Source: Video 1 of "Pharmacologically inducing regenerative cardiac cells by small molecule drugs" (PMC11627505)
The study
The authors differentiate human embryonic stem cells (hESCs) into cardiomyocytes in a dish, then use these cells to screen small molecules for effects on cardiomyocyte identity, including expression of the transcription factor ISL1.

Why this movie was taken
It documents the starting cell material before any test compound is added. hESCs (the line is not stated for this movie; the study uses H9 and HUES7) were differentiated for 14 days with a stepwise protocol, then kept in glucose-free medium with lactate to select for cardiomyocytes. The movie shows the culture at selection day 4 (SD4). Single panel, live culture, apparently transmitted light; no fluorescent marker is described, so the cyan and brown tints are probably not a label. The frame interval, playback speed and real duration are not stated. The scale bar reads 200 followed by Chinese characters that appear to mean pixels, so physical size is unknown.

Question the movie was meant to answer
What does the culture look like at this stage, and what, if anything, do the cells do over time and across the field?

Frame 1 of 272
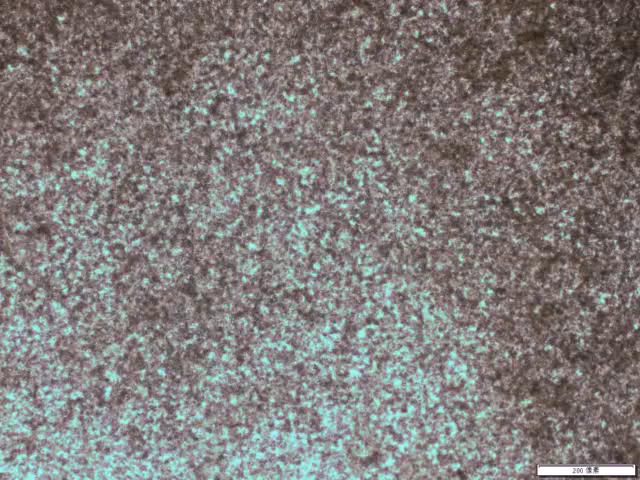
These human cardiomyocytes, made from embryonic stem cells, are being purified by their metabolism. In glucose-free medium with lactate, cardiomyocytes can convert lactate to pyruvate and oxidise it in their mitochondria, whereas most other cells in such cultures depend on glycolysis and tend to starve. Stem-cell-derived cardiomyocytes are known to stay fairly immature and to fire on their own: pacemaker currents and calcium cycling depolarise the membrane, calcium entry triggers further release from the sarcoplasmic reticulum, and sarcomeres shorten. Gap junctions can carry the excitation from cell to cell, so a connected layer can contract as one tissue. The wider study asks whether small molecules alter this identity, including ISL1, a transcription factor of cardiac progenitors; no compound is present here.

At selection day 4 the cells still form a dense, nearly continuous layer, with fine, crowded texture across the field and no large cleared areas, so any cell loss has not opened the sheet at this scale. The darker regions could be thicker, multilayered tissue, but uneven lighting could also explain them. Single cells, sarcomeres and dead cells are not resolved, and purity cannot be judged without a marker. One frame cannot show beating; coordinated, recurring displacement of this texture would.

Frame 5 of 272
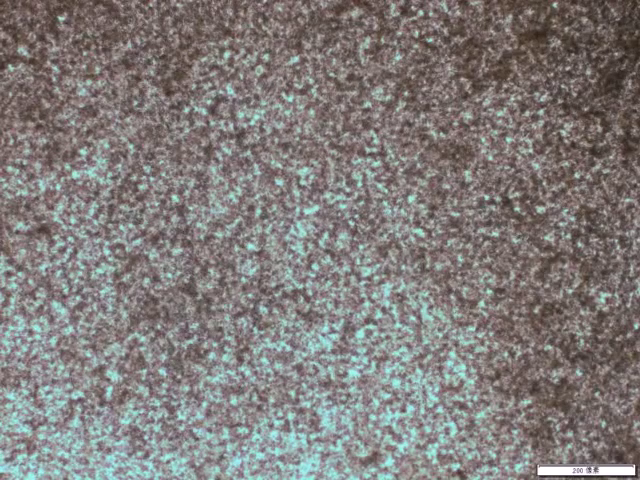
The cardiomyocyte sheet has already moved by the end of this interval, so it is probably not at rest. Cells in the centre and just to its darker side shift toward the paler side, while those at the far dark corner shift the opposite way. Each step is only about 0.1 to 0.3% of the field's width, yet neighbouring clusters move together. The tissue between these regions is therefore stretched a little. Dish drift or vibration would carry all regions the same way, so forces inside the sheet are the better explanation.

The first four frames repeat one picture and the shift arrives as a single step, so its true speed cannot be read. A contraction somewhere in the layer could pull attached neighbours toward it through adherens junctions and matrix, as calcium lets myosin shorten the sarcomeres. One step cannot show whether this is a beat; a return along the same path would. No cell rounds up or detaches, and no gap opens.

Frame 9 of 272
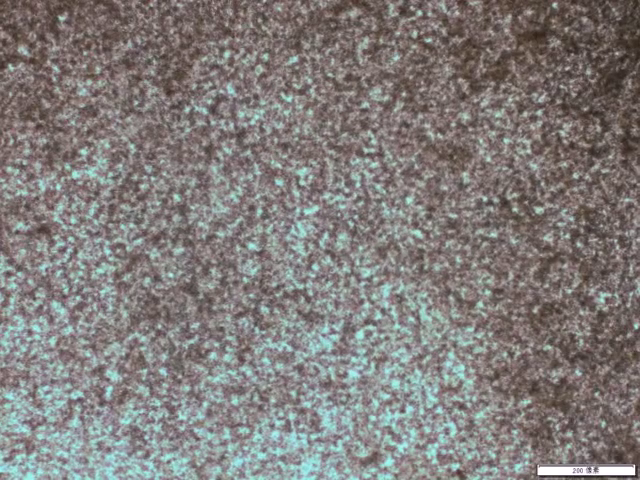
The cardiomyocyte sheet is beating, and its regions do so at different moments. Cells in the centre reach the end of their shift toward the paler side by about frames 6 to 8 and are already turning back at frame 9. Cells between the centre and the darker edge are still travelling toward the paler side, and are close to their own turning point at frame 9. The far dark corner has not started back.

This stagger is what a spreading contraction would produce. As each group shortens, it draws in neighbours ahead of it, then those neighbours shorten in turn; gap junctions probably pass the excitation along, although passive pulling through cell contacts could also delay the movement. A focus change or dish drift would not reverse one region while its neighbour is still moving the other way. Clusters keep their neighbours, with no lasting rearrangement or cell loss.

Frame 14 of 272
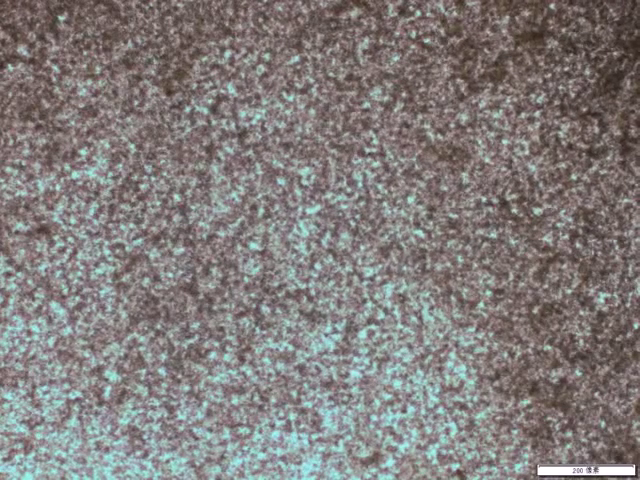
A contraction now sweeps through the middle of the cardiomyocyte sheet. Cells in the centre swing toward the darker side, and the far dark corner swings back toward them, so the tissue between is squeezed. The strongest local shortening is at the centre around frames 10 to 11 and reaches the cells between the centre and the darker edge around frames 14 to 15. At the paler corner, clusters are meanwhile pulled the other way.

The order supports a travelling contraction: calcium-driven shortening starts in one group, then in the next, probably as current passes through gap junctions. Each group is drawn back toward the front while it approaches, then forward after it has passed. Displacement alone therefore does not mark contraction; the squeezing between neighbours does. The sheet stays attached and unbroken as the front passes, so junctions and matrix carry the load.

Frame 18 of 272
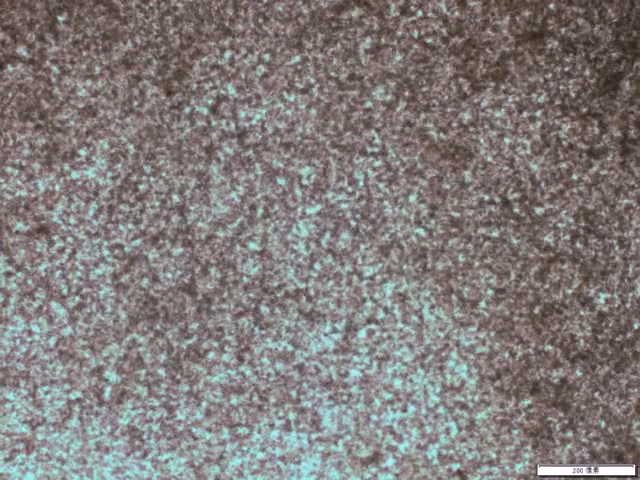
The contraction has moved on toward the darker edge of the cardiomyocyte sheet, and the cells it has left behind are drawn after it. Between the centre and that edge, clusters shift toward the edge, while the far corner is pulled inward to meet them. The centre is already easing back, and cells in the paler half move too: those in the pale corner shift about as far as those near the moving front. Regions move in different directions, which argues against drift of the dish.

The clusters do not truly pause here, since the file repeats one picture over these frames after a sudden step. Cells that keep their neighbours while moving together are being carried by tension through adherens junctions and matrix rather than migrating. Behind the front, calcium is probably being cleared and sarcomeres are relaxing, so these cells can be stretched by neighbours that shorten after them.

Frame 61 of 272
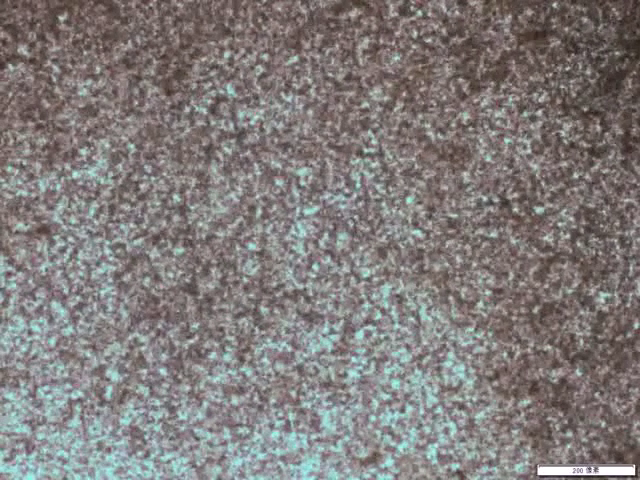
Waves of contraction now run repeatedly across the whole cardiomyocyte sheet, from its paler side to its darker side. One front squeezes the cells on the paler side of the centre at about frames 25 to 26, the centre at 29 to 30, and the dark edge at 37 to 38. The next follows about 18 frames later, passing the same paler-side cells at 43 to 44 and the dark edge at 55 to 56. As one front leaves, another enters behind it.

This sequence fits excitation spreading from cell to cell, probably through gap junctions, with calcium-driven shortening following in each group. Movement in the two directions takes similar time, so no fast pull and slow recoil can be separated. At frame 61 the cells between the centre and the dark edge are drawn back toward a new front that has only reached the paler side of the centre; they are being pulled ahead of their own contraction. Cells of the upper pale region move least. Clusters regain their neighbours after every wave, with no gap or visible cell loss.

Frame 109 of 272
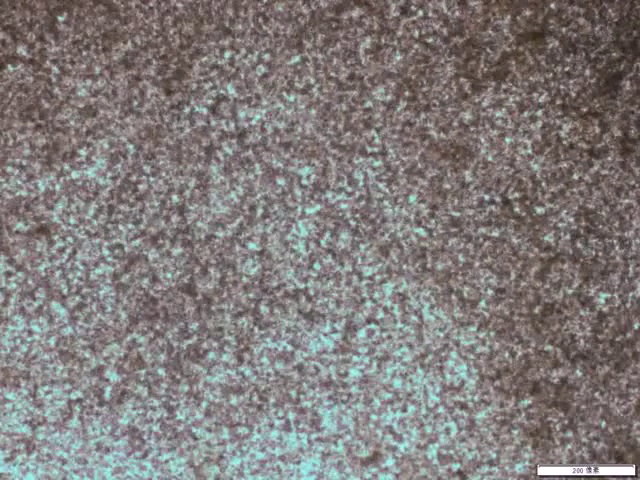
Contraction waves keep crossing the cardiomyocyte sheet in the same direction and at the same spacing, about 18 frames. Between the centre and the dark edge, clusters are drawn toward the oncoming front between about frames 93 and 98, turn around near frame 100, and are carried after it by 105 as it passes. The same front squeezed the paler side of the centre at 95 to 96 and the centre at 100 to 101. At frame 109 these clusters sit at the opposite end of their path, while a new front is entering at the pale edge.

The sheet therefore shows no shared rest between beats: some part of it is always shortening. Each passage restores the same neighbours and spacing, so contacts and matrix appear to recoil elastically. Repeated work needs ATP for myosin and for pumping calcium back into the sarcoplasmic reticulum; mitochondrial lactate oxidation probably supplies much of it, though metabolism is not measured. Cells on the pale side move too, strongly at the lower corner and least in the upper part.

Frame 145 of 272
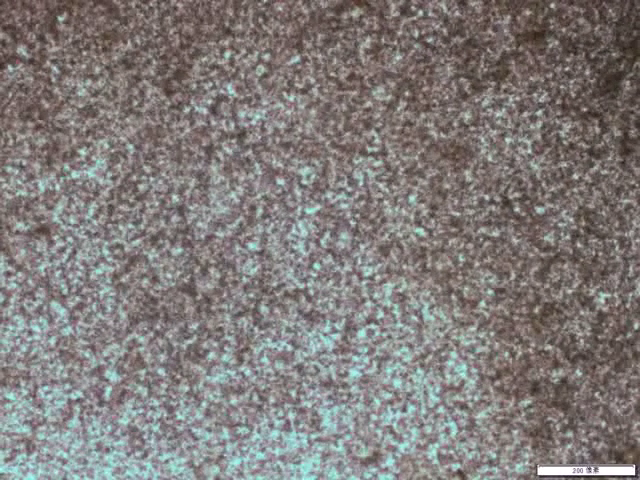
The cardiomyocyte sheet is still beating as a train of travelling waves, and its structure does not visibly change. One full crossing is clear: the front squeezes the pale edge at about frames 127 to 128, the paler side of the centre at 131 to 132, the centre at 134 to 135, and the dark edge at 143 to 144. The next front enters at the pale edge just as this one leaves. The crossing takes about 16 frames, close to the interval between waves, so the field holds roughly one wave at a time.

The repeated route suggests that excitation keeps arriving from beyond the pale edge. A pacemaker group there or a circulating wave could supply it, and the source is out of view. Clusters between the centre and the dark edge seem to hold still from 135 to 139 only because the file repeats a picture, so this hold says nothing about calcium or myosin. Neighbours and spacing recover after each wave, with no new gap; purity and ISL1 status remain unknown.

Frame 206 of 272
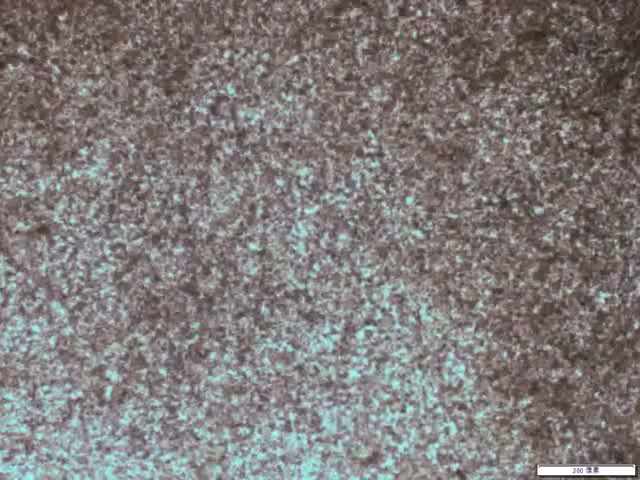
Contraction waves are still crossing the cardiomyocyte sheet, unchanged in route and spacing since frame 145. A front squeezes the paler side of the centre at about frames 185 to 186, the centre at 188 to 189, and the dark edge at about 194 to 195. The next reaches the centre at 206 to 207. At frame 206 the centre is therefore the shortening region, and the clusters between it and the dark edge are drawn toward it, just ahead of their own turn.

The apparent rest of these clusters from 195 to 199 is a repeated picture, so no electrical pause can be inferred. Cycling calcium release and reuptake probably drives each group as excitation reaches it. Local area rises and falls by about 1 to 3.5% per wave, most in the upper part of the dark side and least in the upper pale region and at the lower end of the dark edge. Stronger contraction, thicker tissue or softer attachment could explain that difference. Neighbours recover after each wave, with no new gaps or visible detachment, so the tissue sustains rhythmic work in lactate medium.

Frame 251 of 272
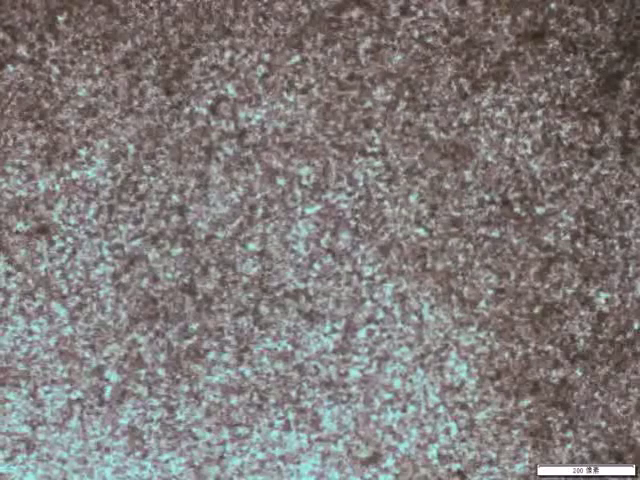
The cardiomyocyte sheet keeps conducting the same contraction waves, with no sign that they weaken or that the tissue rearranges. One front enters at the pale edge at about frames 233 to 234, squeezes the centre near 239 to 240, and reaches the dark edge at 250 to 251, as the next enters. Between the centre and the dark edge, clusters are drawn toward this front by 240 and carried after it by 249 to 251. Their stillness from 240 to 244 is a repeated picture. The dark patch there only fades as image sharpness changes, which is not cell loss.

Waves remain about 18 frames apart, so the source behind them is steady. Pacemaker currents and calcium cycling in an unseen group of cells could set this rhythm, or a wave could be circulating through a closed path outside the field.

After four days of selection, contraction reaches essentially all parts of the visible sheet. This supports working, coupled cardiomyocytes over much of it, but passive cells can be dragged along, so purity and ISL1 remain unknown.

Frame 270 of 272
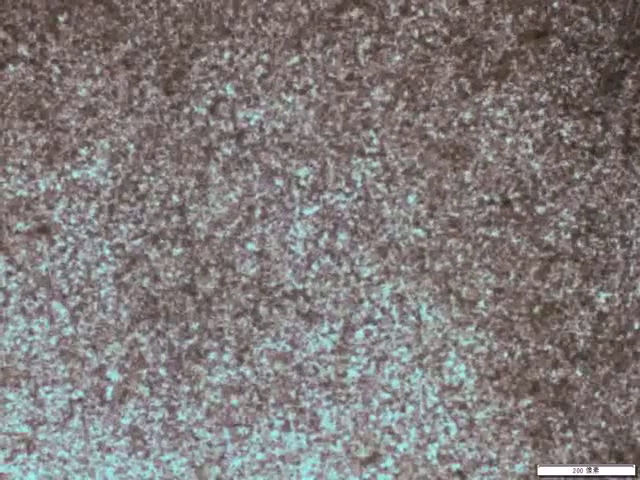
The cardiomyocyte sheet carries one more complete contraction wave, and another is entering as the movie ends. The front squeezes the paler side of the centre at about frames 254 to 255, the centre at 260 to 261, and the dark edge at 268 to 269; the pale edge is shortening again at 269 to 270. Between the centre and the dark edge, clusters are drawn toward the front until about 262, follow it by 267, and are being pulled back again at 270. The interval is again about 18 frames, so whatever starts these waves keeps a steady rhythm.

The clusters return to the same neighbours, with no new gap or visible detachment, so cell contacts and matrix recoil elastically. Over the movie, this culture behaves as a continuous sheet that passes spontaneous contraction across the whole field, with unequal strength. That shows functional, mechanically coupled cardiomyocytes before any compound is added. A calcium or voltage reporter would be needed to see the excitation itself, and markers to find non-cardiac cells or ISL1.

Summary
These stem-cell-derived cardiomyocytes form a continuous sheet that beats by itself, as a train of contraction waves crossing the whole field. Each front enters at the paler side, passes through the centre, and leaves at the darker side about 16 frames later; the next enters as it leaves. Cells are drawn back toward an approaching front, squeezed as it passes, and carried after it. Local area changes by about 1 to 3.5% per wave. Probably gap junctions pass the excitation, calcium release lets myosin shorten sarcomeres, and lactate oxidation supplies much of the ATP; none of this is measured here.

The beat is present from the first frames. About 15 waves pass, some 18 frames apart, with no change in route or strength. The file repeats one picture for about five frames in every fifteen, so apparent holds or pauses are not biological. No lasting rearrangement, gap or detachment appears.

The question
The movie largely answers this. The culture is a dense, unbroken sheet after four days of selection (frames 1 and 270), and essentially all of it moves with a spreading, repeated contraction. Frames 25–38, 127–144 and 233–251 show single crossings best. Movement is strongest in the upper part of the dark side and weak in the upper pale region, while the lower pale corner moves clearly. The starting material therefore includes working, coupled cardiomyocytes before any compound is added. Purity, ISL1 and the fate of non-cardiac cells remain unknown, because no marker is present, single cells are not resolved, and passive cells can be dragged by neighbours. Without a frame interval or physical scale, neither beats per minute nor wave speed can be given.

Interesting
1. The wave takes nearly a whole beat interval to cross the field, so some part of the sheet is always shortening. Slow conduction through immature, poorly coupled cells, or a circulating (re-entrant) wave, could explain this. Re-entrant waves arise spontaneously in rings of human stem-cell-derived cardiomyocytes (PMC7070090), but no rotation centre or starting point lies in this field. In contrast, the companion movie of compound-treated cells after washout shows brief twitches separated by stillness. Confidence is high for the wave and low for its source. Wide-field voltage or calcium imaging would find a focus or a circuit, and a conduction block cut across the path would stop only the latter.

2. The waves show the order of contraction, not of excitation. In human stem-cell-derived cardiomyocyte sheets, contraction need not start in the same order as the electrical signal (PMC7511828). Here the smooth, one-way spread makes conduction likely, with moderate confidence, assuming ordinary video rate. Simultaneous voltage and motion recording, with gap junctions blocked, would test it.

3. Local shortening differs about fourfold across the sheet. Weakly moving cells could be non-cardiac, less contractile, or firmly anchored. Confidence is high for the difference and low for any cause. Traction-force measurement, then troponin T staining of the same field, would separate these.

